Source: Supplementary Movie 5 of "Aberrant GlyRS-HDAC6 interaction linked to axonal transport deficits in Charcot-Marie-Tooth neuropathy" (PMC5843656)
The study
The authors use mice carrying a dominant mutation in glycyl-tRNA synthetase (Gars P234KY/+), a model of the inherited peripheral neuropathy CMT2D, and their wild-type littermates. They ask how the mutant protein affects peripheral axons, and test tubastatin A (Tub A), an inhibitor of the tubulin deacetylase HDAC6.

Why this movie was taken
It is the solvent control for the mutant genotype in the drug test. Dorsal root ganglion (DRG) neurons from postnatal day 12 Gars P234KY/+ mice were grown in microfluidic chambers and kept 24 h in 0.02% DMSO without Tub A. Nerve growth factor labelled with quantum dot QD655 (QD-NGF) was added to the distal axon compartment for about 3 h, then unbound label was rinsed off. The single panel shows the QD655 signal (magenta here); bright spots are QD-NGF, carried in endosomes. Proximal axon segments were imaged live with a 100x objective, by the methods at 1 frame per s for 2 min; this file has 60 frames, so its exact frame interval is unsure. No clock or scale bar is printed, and which end faces the cell bodies is not marked.

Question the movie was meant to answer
How do QD-NGF spots behave over time in mutant DRG axons given solvent only?

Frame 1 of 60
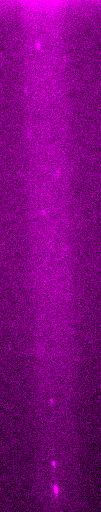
These mutant sensory axons have taken up NGF at their distal ends and are carrying it in endosomes through the proximal segment filmed here. In DRG neurons generally, NGF binds TrkA at the terminal, the complex is internalised, and dynein–dynactin hauls the resulting signalling endosome along microtubules to the cell body, where it supports survival and gene expression. Since QD-NGF was given only to the distal compartment, spots inside a proximal axon have probably already travelled a long way by this route.

HDAC6 removes acetyl groups from α-tubulin, and in other neurons greater acetylation favours motor recruitment and transport. This solvent-only culture leaves HDAC6 uninhibited, so it shows how cargo behaves in Gars P234KY/+ axons without the drug.

The axons now hold only a few separate carriers: two bright endosomes close together near one end, a weaker one in line with them, another distinct spot near the opposite end, and some barely visible candidates between. The line of three suggests they share one axon, though axon outlines are unlabelled. Brightness probably reflects quantum dot number, but focus and blinking also alter it. A single frame cannot tell moving cargo from paused cargo, so speed, direction and stops remain open.

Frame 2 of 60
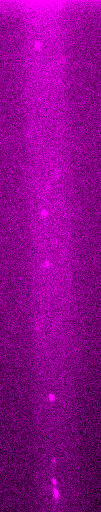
Several NGF carriers hold their place over this one-frame step, so at least part of the cargo in these mutant axons is paused or too slow to resolve. The endosome at the far end has not moved, and one of the barely visible candidates midway along now shines clearly at the same site, confirming it as a real carrier. The formerly weaker endosome in the line of three also brightens with only a slight shift. Such quick gains more likely reflect quantum dots blinking on or a focus change than fresh NGF loading.

The near-end group now shows three spots. Its two original endosomes still lie almost where they were, though the one facing the rest of the line has dimmed sharply, and a bright spot has appeared between them. Because both original places remain occupied, a carrier lit up by its quantum dots suits this better than one endosome running toward its neighbour. Another spot appears mid-axon, either newly arrived or newly lit. None of this yet establishes a direction of transport.

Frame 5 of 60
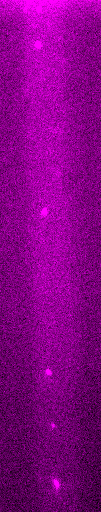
Dynein is probably driving the mobile NGF endosomes here: all three carriers that clearly move travel the same way, from the near end toward the far end. Known NGF transport suggests this is retrograde, so the cell bodies probably lie beyond the far end.

The carriers move unevenly. The lead endosome of the original line of three creeps, then takes a longer step; the weak one behind it advances in shortening steps, if it is the same spot throughout. The mid-axon spot creeps, runs, and seems to reach the stationary carrier ahead, whose signal is now brighter and elongated. That may be overlap on a shared track rather than fusion. Changing numbers of engaged motors or local obstacles could vary the pace.

Other cargo is stalled: the far-end endosome stays put, and the near-end pair, now one elongated spot, holds its place. The slight shift noted earlier was probably the start of real transport, and the mid-axon spot was a moving carrier.

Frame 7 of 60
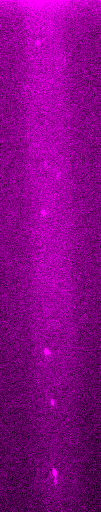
The mid-axon NGF endosome passes the stalled carrier it had reached, so the bright, elongated signal there was overlap rather than fusion. One frame later the two are separate, with the runner ahead and the stalled carrier still in place. The tracks evidently leave room to pass, perhaps on another microtubule or in a neighbouring axon. The runner then fades; a faint spot farther ahead may be the same endosome with its quantum dots dimmed.

The lead endosome and the weak one behind it both advance toward the far end, quickly and then in a much shorter step. Stalled cargo does not move with them, which rules out stage drift; fewer engaged dynein motors or local obstacles could explain the slowing.

At the near end, the stalled pair stretches the same way, its bright part advancing ahead of a weak tail. One endosome has probably restarted while its neighbour lags, though motion blur could contribute. Pauses in these untreated mutant axons can therefore be temporary, while the far-end carrier remains essentially stationary.

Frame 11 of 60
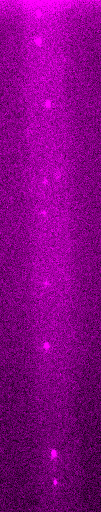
Dynein-driven transport is still running toward the far end, but each NGF endosome keeps its own pace. The weak follower closes on the slow lead endosome, merges with its signal, then probably emerges ahead and runs on in two nearly equal long steps. The brighter endosome left behind only creeps. An exchange, with the lead running off and the follower stopping, cannot be excluded, but the emerging spot has the follower's weaker signal. As in the earlier pass, a slow carrier does not block the track.

The stretched near-end signal resolves into two endosomes: the bright one creeps, pauses and then takes a longer step, while its partner holds its site, dimming briefly, probably by blinking. This supports a restart of one carrier rather than motion blur, and suggests the pause is set by each cargo's motors or tethering, not by the axon as a whole.

The midway carrier remains stalled and the far-end one at most creeps. Just ahead of the midway carrier, a weak spot shines near one place for several frames, close to where the earlier runner was last bright. That runner may therefore have paused and blinked there instead of running on, although a separate carrier is possible. New spots beyond the far-end carrier and between it and the midway carrier have no traceable origin.

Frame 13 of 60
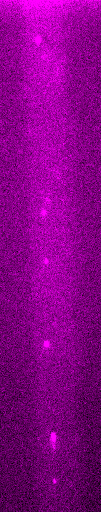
Dynein-type transport toward the far end continues, and it alternates between runs and brief pauses. The weak endosome that had passed the slow lead carrier almost stops for one frame, then takes a long step while the lead barely creeps. A stop this brief suits a short loss of motor engagement better than lasting tethering, though a local obstacle is possible.

The bright near-end endosome keeps moving in two similar steps, so its restart has become a sustained run, while its partner stays put. A weak spot appears between them, then the bright endosome gains a tail. A faint, faster carrier is probably catching it up, but motion blur could contribute.

The unexplained spot between the midway and far-end carriers now advances, supporting its reading as a runner. It may then be the dim spot nearing the stalled far-end endosome, after a longer step. The spot beyond that endosome has disappeared, by leaving or dimming. The midway carrier remains stalled; the faint spot now just ahead of it has no clear origin.

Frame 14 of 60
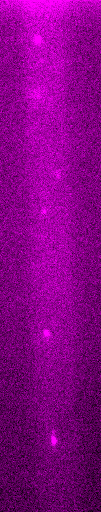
The slow lead endosome speeds up again, taking a clear step toward the far end after barely creeping. Its dynein team is evidently still engaged or quick to re-engage, so its slowness so far is probably intermittent motor activity or local drag rather than permanent tethering.

The bright near-end endosome halts: its main signal makes no forward progress, and its weak extension now lies ahead of it instead of behind. This fits a fainter carrier overtaking it and weakens the motion-blur explanation. Its run has at least been interrupted. The stationary partner behind has vanished, probably because its quantum dots blinked off, as they did before.

The weak runner is no longer visible at its last site; it may have run on or dimmed. The spot just ahead of the midway carrier has gone. The faint signal now visible farther on lies off to one side, at a site where a weak spot has flickered since the first frame, so it is probably a separate stationary carrier rather than the same spot advanced. A diffuse spot farther along has no clear origin. The far-end and midway carriers make no clear headway, and the dim spot nearing the former is now too weak to follow.

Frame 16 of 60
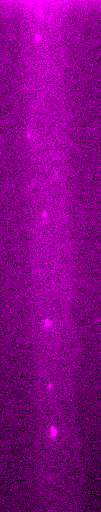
Dynein-driven transport of NGF toward the far end continues, and the near-end endosome's halt proves brief: it takes one clear step, then a short one. The slow lead endosome shows the same rhythm, with a long step and then a near stop. They are well apart, so this is more likely coincidental motor pausing than a shared obstacle.

The faint carrier that seemed to overtake the near-end endosome has probably separated. A distinct weak spot now lies well ahead of it, about halfway to the lead, which supports two endosomes over motion blur.

The midway carrier brightens and its signal shifts slightly backward. A faint spot appears just behind it, then vanishes; a runner merging with its signal could explain the shift, though a small backward slip is possible. The faint spot ahead holds its site, so it may be paused too. The dim spot behind the far-end endosome disappears, perhaps by passing it or blinking off, while that endosome stays essentially stalled. Another spot farther along has no traceable origin.

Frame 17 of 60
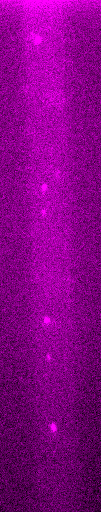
The overlap at the midway carrier resolves in the direction dynein would pull. A bright endosome now lies clearly ahead, toward the far end, and a weaker signal remains close to the old site. This supports a runner having briefly merged with the stalled carrier, and makes the backward slip suggested earlier less likely. The stalled carrier itself may instead have broken free, leaving a fainter one behind. The faint spot farther ahead again barely moves, so it is probably paused.

The weak carrier between the near-end endosome and the lead takes a long step, of about the same length as the midway runner's, closing on the lead. The two brighter endosomes only creep, so fast and slow cargo still share this stretch, consistent with pace being set carrier by carrier.

The far-end endosome stays stalled but brightens and gains a sideways extension, perhaps a passing endosome or a blinking neighbour. The isolated spot between it and the midway carrier has left or dimmed.

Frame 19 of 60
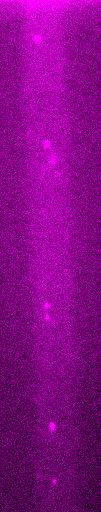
Dynein-type transport toward the far end continues, with fast and slow endosomes still sharing the same stretch. The weak carrier chasing the lead makes two long steps of similar length, while the lead makes two much shorter ones, so the gap shrinks by about two-thirds. Both are moving, so the difference probably lies in each cargo's engaged motors or drag.

The bright endosome ahead of the midway site nearly vanishes for one frame, then a similar one shines well ahead. This is probably the same carrier, its quantum dots briefly off or out of focus during a run, but the gap leaves identity uncertain. The weak signal at the old site fades, so whether the stalled carrier has left or gone dark is unclear. The faint spot ahead appears paused; a diffuse spot beside its path has no clear origin.

The near-end endosome makes almost no net progress and is pausing again. Behind it, a spot appears and holds its site, possibly its vanished stationary partner blinking back on. The far-end endosome stays stalled and loses its sideways extension.

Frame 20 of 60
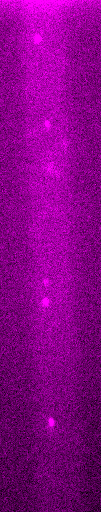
Dynein-type transport toward the far end continues, and the fast, weak endosome has probably now overtaken the slow lead. It lay just behind the lead one frame ago; now a weak spot is clearly ahead, while the brighter one has only crept. This implies a longer step than the lead's by roughly an order of magnitude. If the two had instead kept their order, both would have moved and exchanged brightness, which is possible with blinking but less likely. It is the second probable pass of this lead, again suggesting its slowness lies with its own motors or drag, not with a blocked axon.

The bright runner ahead of the midway site takes another clear step, which strengthens its reading as one carrier on a sustained run. The diffuse signals behind it are too weak and out of focus to track, so an apparent backward shift there is not good evidence of reversal.

The near-end endosome creeps, and the spot behind it vanishes, consistent with blinking. The far-end endosome remains stalled.

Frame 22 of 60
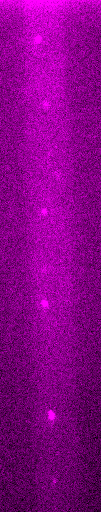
Dynein-type transport toward the far end continues in a stop-and-go rhythm. The runner ahead of the midway site barely moves for one frame, then takes a long step, so its run includes a brief pause. The near-end endosome does the same, but with a step less than half as long. Brief loss of motor engagement would explain both, and because the two carriers are far apart, the matching timing is probably chance.

The weak endosome that overtook the lead slows over two shortening steps and fades almost to nothing, while the lead makes no forward progress. The faster cargo can therefore lose pace too, so being fast is a phase rather than a fixed property.

The midway carrier shines again at its original site and holds there. It had therefore most likely stayed in place with its quantum dots dark after the bright runner moved ahead, rather than breaking free, which supports the reading that the runner passed it. Another weak spot appears behind the near-end endosome and holds its site, possibly its stationary partner again. The far-end endosome makes no clear progress.

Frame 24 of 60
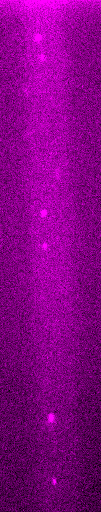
Dynein-type transport toward the far end continues most clearly in the runner ahead of the midway site, which takes two clear steps, the second nearly twice the first, and closes on the stalled far-end endosome. After its brief pause it has returned to a sustained, faster run, which fits motors re-engaging.

The weak carrier ahead of the slow lead brightens without advancing, then probably takes a renewed step, so its slowing and fading were a pause plus probable blinking. The lead shifts slightly backward, then vanishes from its site. Its quantum dots may have gone dark or out of focus; a long jump that exchanges identities with the spots ahead is possible but less likely.

The near-end endosome also slips back slightly and stays there, while its partner brightens at an unchanged site. Stage drift is therefore unlikely; recoil against weakly engaged dynein or a brief kinesin pull could explain the slip, but it is too small to call a reversal.

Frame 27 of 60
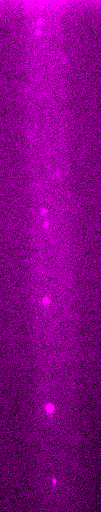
Dynein-type transport continues toward the far end, and the far-end endosome, which has only crept forward by a few steps' worth since the start, now moves more clearly. The runner's signal first merges with it; two endosomes then emerge and both shift forward by similar amounts, leaving the old site empty. The weaker one is in front, so the runner probably passed, although the far-end carrier may instead have moved off ahead of it. The near-end partner and the midway carrier hold their sites, so this is not drift. Very slow cargo can evidently speed up, perhaps when motors engage or a tether lets go.

The lead endosome reappears near its old site and creeps forward, confirming that it had gone dark rather than jumped. The weak carrier ahead of it advances in shortening steps, then nearly stops just behind the stalled midway carrier, which dims and returns in place, as blinking would do.

The near-end endosome recovers its slip, takes a clear step and halts again, so the slip was no sustained reversal. It also looks larger and brighter, through focus, unblinking or an overlapping carrier.

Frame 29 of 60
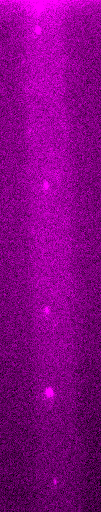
Dynein-type transport toward the far end continues, but one NGF carrier now goes the other way. The slow lead endosome steps back toward the near end and stays there, while the near-end endosome moves forward and its partner holds its site, so stage drift is not the cause. This shift is clearer than the lead's earlier slip. A short kinesin-driven reversal or recoil after dynein lets go would fit; the lead going dark as a neighbour lights up remains possible.

Ahead of it, the stalled midway carrier and the weak carrier behind it become one signal at the midway site, which is then empty as a single spot appears well ahead. The weak carrier has probably run on, as earlier runners did at this site, while the midway carrier went dark again; that both left together cannot yet be excluded.

The near-end endosome ends its halt with a short step, then one about three times longer, consistent with motors re-engaging. Of the far-end pair, both creep forward; then the rear one stops again and the front one disappears, probably leaving the field or lost in the glare there.

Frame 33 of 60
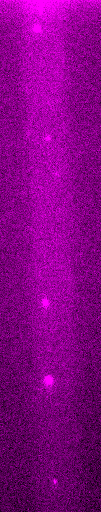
Dynein-type transport toward the far end continues, and the single runner that left the midway site shows a run giving way to a near stop. It takes one long step and a somewhat shorter one, then only creeps, as if motor pull weakened or the endosome met local resistance. Behind it, a weak signal returns briefly at the midway site, so the stalled carrier had gone dark there and the runner went on alone. A faint spot beside and behind the runner stays near one site, probably a paused carrier on a separate track.

The slow lead endosome brightens and recovers ground with a forward step, wavers slightly, then inches forward again. Its backward movement was therefore a brief excursion rather than sustained transport the other way, consistent with recoil or a short kinesin pull.

The near-end endosome pauses, dims sharply, then shines again as it takes two clear forward steps. Its neighbours stay visible during the dimming, so blinking of a few dominant quantum dots is likelier than whole-field defocus, although a local focus shift is possible. Its partner vanishes for one frame and returns at the same site, again fitting blinking in stationary cargo. The rear far-end endosome barely advances.

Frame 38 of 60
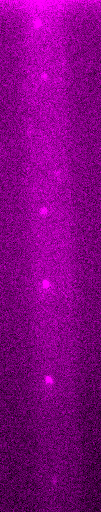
Dynein-type transport continues toward the far end, and the slow lead NGF endosome now breaks into a new sustained advance. It pauses, slips back slightly, then moves forward in three lengthening steps, the last about twice the one before. This fits motors re-engaging one after another or drag easing, and shows that its earlier sluggishness was not permanent tethering.

The runner ahead, which had almost stopped, also restarts: apart from one frame in which it is too dim to follow, it advances in similar long steps. The near-end endosome instead halts after its last run, and its partner flickers in place, so stage drift cannot explain the other movements.

Between lead and runner, the stalled midway carrier lights up again at its old site and brightens. It has held essentially one place since the first frames while other cargo went by, as expected of an endosome that is tethered or has lost its motors, with quantum dots that blink. At the far end, a bright spot appears briefly behind a weaker one; both vanish, then one returns slightly forward and stays. A passing carrier or a brief backward excursion could explain this, but identity is lost.

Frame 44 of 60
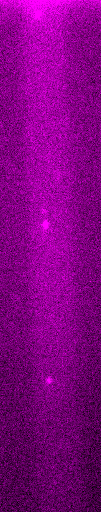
Dynein-type transport toward the far end now shows most clearly in the slow lead endosome, whose restart has become a sustained run. It advances in every frame: one long step, then two about a third as long, then lengthening steps again, ending just behind the paused carrier. Its pull varies without being lost, as expected if the number of engaged dyneins or the local drag fluctuates. It is now persistent cargo, so pace reflects a carrier's current state.

The paused carrier repeatedly disappears and returns at essentially one site, which fits quantum dot blinking in stationary cargo. The near-end endosome slips back slightly, then recovers with no net progress, while its partner flickers in place; the slip is too small to call a reversal.

The runner takes one more step, then vanishes, by dimming or a fast departure. The far-end endosome steps forward, then wavers in the glare. Its signal briefly gains a tail, perhaps the runner passing, but that link cannot be traced.

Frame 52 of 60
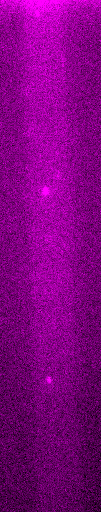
Dynein-type transport toward the far end carries the slow lead endosome past the stalled midway carrier, and then its long run ends. The lead takes a long step to the midway site, continues in shorter, uneven steps, and then holds one position through the last frames, still bright. Motor disengagement or local resistance could explain the stop. Persistence was thus another temporary state of this cargo.

As the lead arrives, the two signals become one, and the midway site looks empty after it leaves, until a weak spot flickers there once more for a single frame. The midway carrier therefore probably stayed behind, mostly dark, rather than moving off with the lead: even this bright endosome can pass stationary cargo without dragging it along. A faint spot just ahead of the lead and to one side flickers in place, probably a stationary carrier on a neighbouring track.

The near-end endosome brightens and dims with only small back-and-forth shifts and no net progress, so its halt is now prolonged. Its partner flickers at its usual site, then disappears, consistent with blinking. The far-end signal is too lost in glare to show clear travel.

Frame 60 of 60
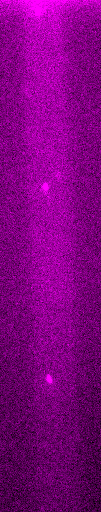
Transport has nearly stalled by the end: none of the traceable NGF endosomes makes a sustained run. The lead endosome edges a short way toward the far end, then holds its new site through a brief dimming, so its stop is now a pause with one small advance. The faint carrier beside and ahead of it flickers in place.

The near-end endosome wavers back and forth without net progress, as cargo might when loosely tethered or held by weakly engaged, opposing motors. It brightens strongly, then narrows and dims again, which fits blinking or focus better than cargo gain. Its partner blinks on and off at a fixed site, so drift is negligible. The far-end signal brightens within the glare, but its movement cannot be read reliably.

Across the movie, these solvent-treated mutant axons carry NGF mainly in one direction, probably retrograde, with frequent pauses. Whether the pauses reflect mutant Gars or uninhibited HDAC6 needs the wild-type and Tub A movies.

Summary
Sensory neurons take up NGF at their terminals in endosomes. Known biology has dynein hauling these along microtubules to the cell body. This movie shows the endosomes but not the motors or tracks. Frame numbers give the timing: 60 frames last about 1 min at 1 frame/s, or 2 min if the full recording was subsampled.

NGF carriers moved mainly one way, toward the far end, probably retrograde, in runs broken by pauses. Weak runners overtook slower or stalled cargo; two of them, followed across short dark gaps, probably crossed most of the field in under 30 frames each. The slow lead advanced in bursts, slipped back at frame 28, then ran through frames 36–49 before nearly stopping, covering about 40% of the filmed length in the whole movie. The near-end endosome advanced until about frame 33 and then made little net progress. The far-end endosome crept from the start and moved faster from about frame 25. The midway carrier stayed at one site, blinking, from frame 1 to at least frame 50, while runners and finally the lead went past. It and the near-end partner, fixed at its own site, exclude appreciable drift. By frames 53–60, no traceable carrier was making a sustained run.

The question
In solvent-only mutant axons, QD-NGF endosomes move intermittently and predominantly in one direction, with frequent pauses, occasional small backward slips and some very long stalls. The movie answers this clearly in qualitative terms. Frames 2–20 show runs, pauses and overtaking; frames 23–30 show slips and recovery; frames 36–49 show the lead's sustained run; frames 53–60 show near-standstill. Stop-and-go motion alone is not a mutant sign: in normal rat DRG axons, travelling NGF vesicles move only about 55% of the time (PMC4735336).

Speeds and pause fractions are only partly answered: frame interval and scale are uncertain, blinking interrupts identities and glare hides the far end. Retrograde direction is inferred. In the companion movies, bright carriers in wild-type solvent axons and in mutant axons given Tub A mostly run on across the field, though some spots in the Tub A movie stay fixed; untreated mutant axons show many stalled carriers, as here. That fits a mutant slowing relieved by HDAC6 inhibition, but one movie per condition cannot establish it.

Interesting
1. Weak carriers twice probably overtook the slow, brighter lead (frames 7–11 and 19–20). Smaller endosomes with less NGF may meet less drag, or have more active motors per cargo. Confidence is moderate for the passes and low for the link with brightness: blinking confounds it, and bright carriers run fast in the companion wild-type solvent and Tub A movies. Non-blinking probes and intensity-versus-speed tracking of many carriers would test this.

2. The midway carrier was passed repeatedly (about frames 5–6, 16–17, 28–29 and 45–46) yet kept its site, so stalled cargo does not block the axon. It may be tethered, lack active motors or sit on another microtubule. Confidence is high that one site held a carrier and moderate that it was the same one throughout. Labelling motors or microtubules alongside NGF would distinguish the causes.

3. The lead slipped back clearly at frame 28, and the near-end endosome slightly at frames 23 and 39, while stationary carriers held their sites. Recoil from tethers or brief kinesin pulls could explain this. Confidence that cargo shifted is moderate, but the mechanism is a guess. Faster tracking with acute dynein or kinesin inhibition would help.

4. Runs dwindled late, and no weak runner could be followed after about frame 39. Labelled cargo may be depleted after rinsing, light may damage transport, or this may be chance. Confidence is low with so few carriers. Varying illumination, delaying imaging and pooling many axons would distinguish these.

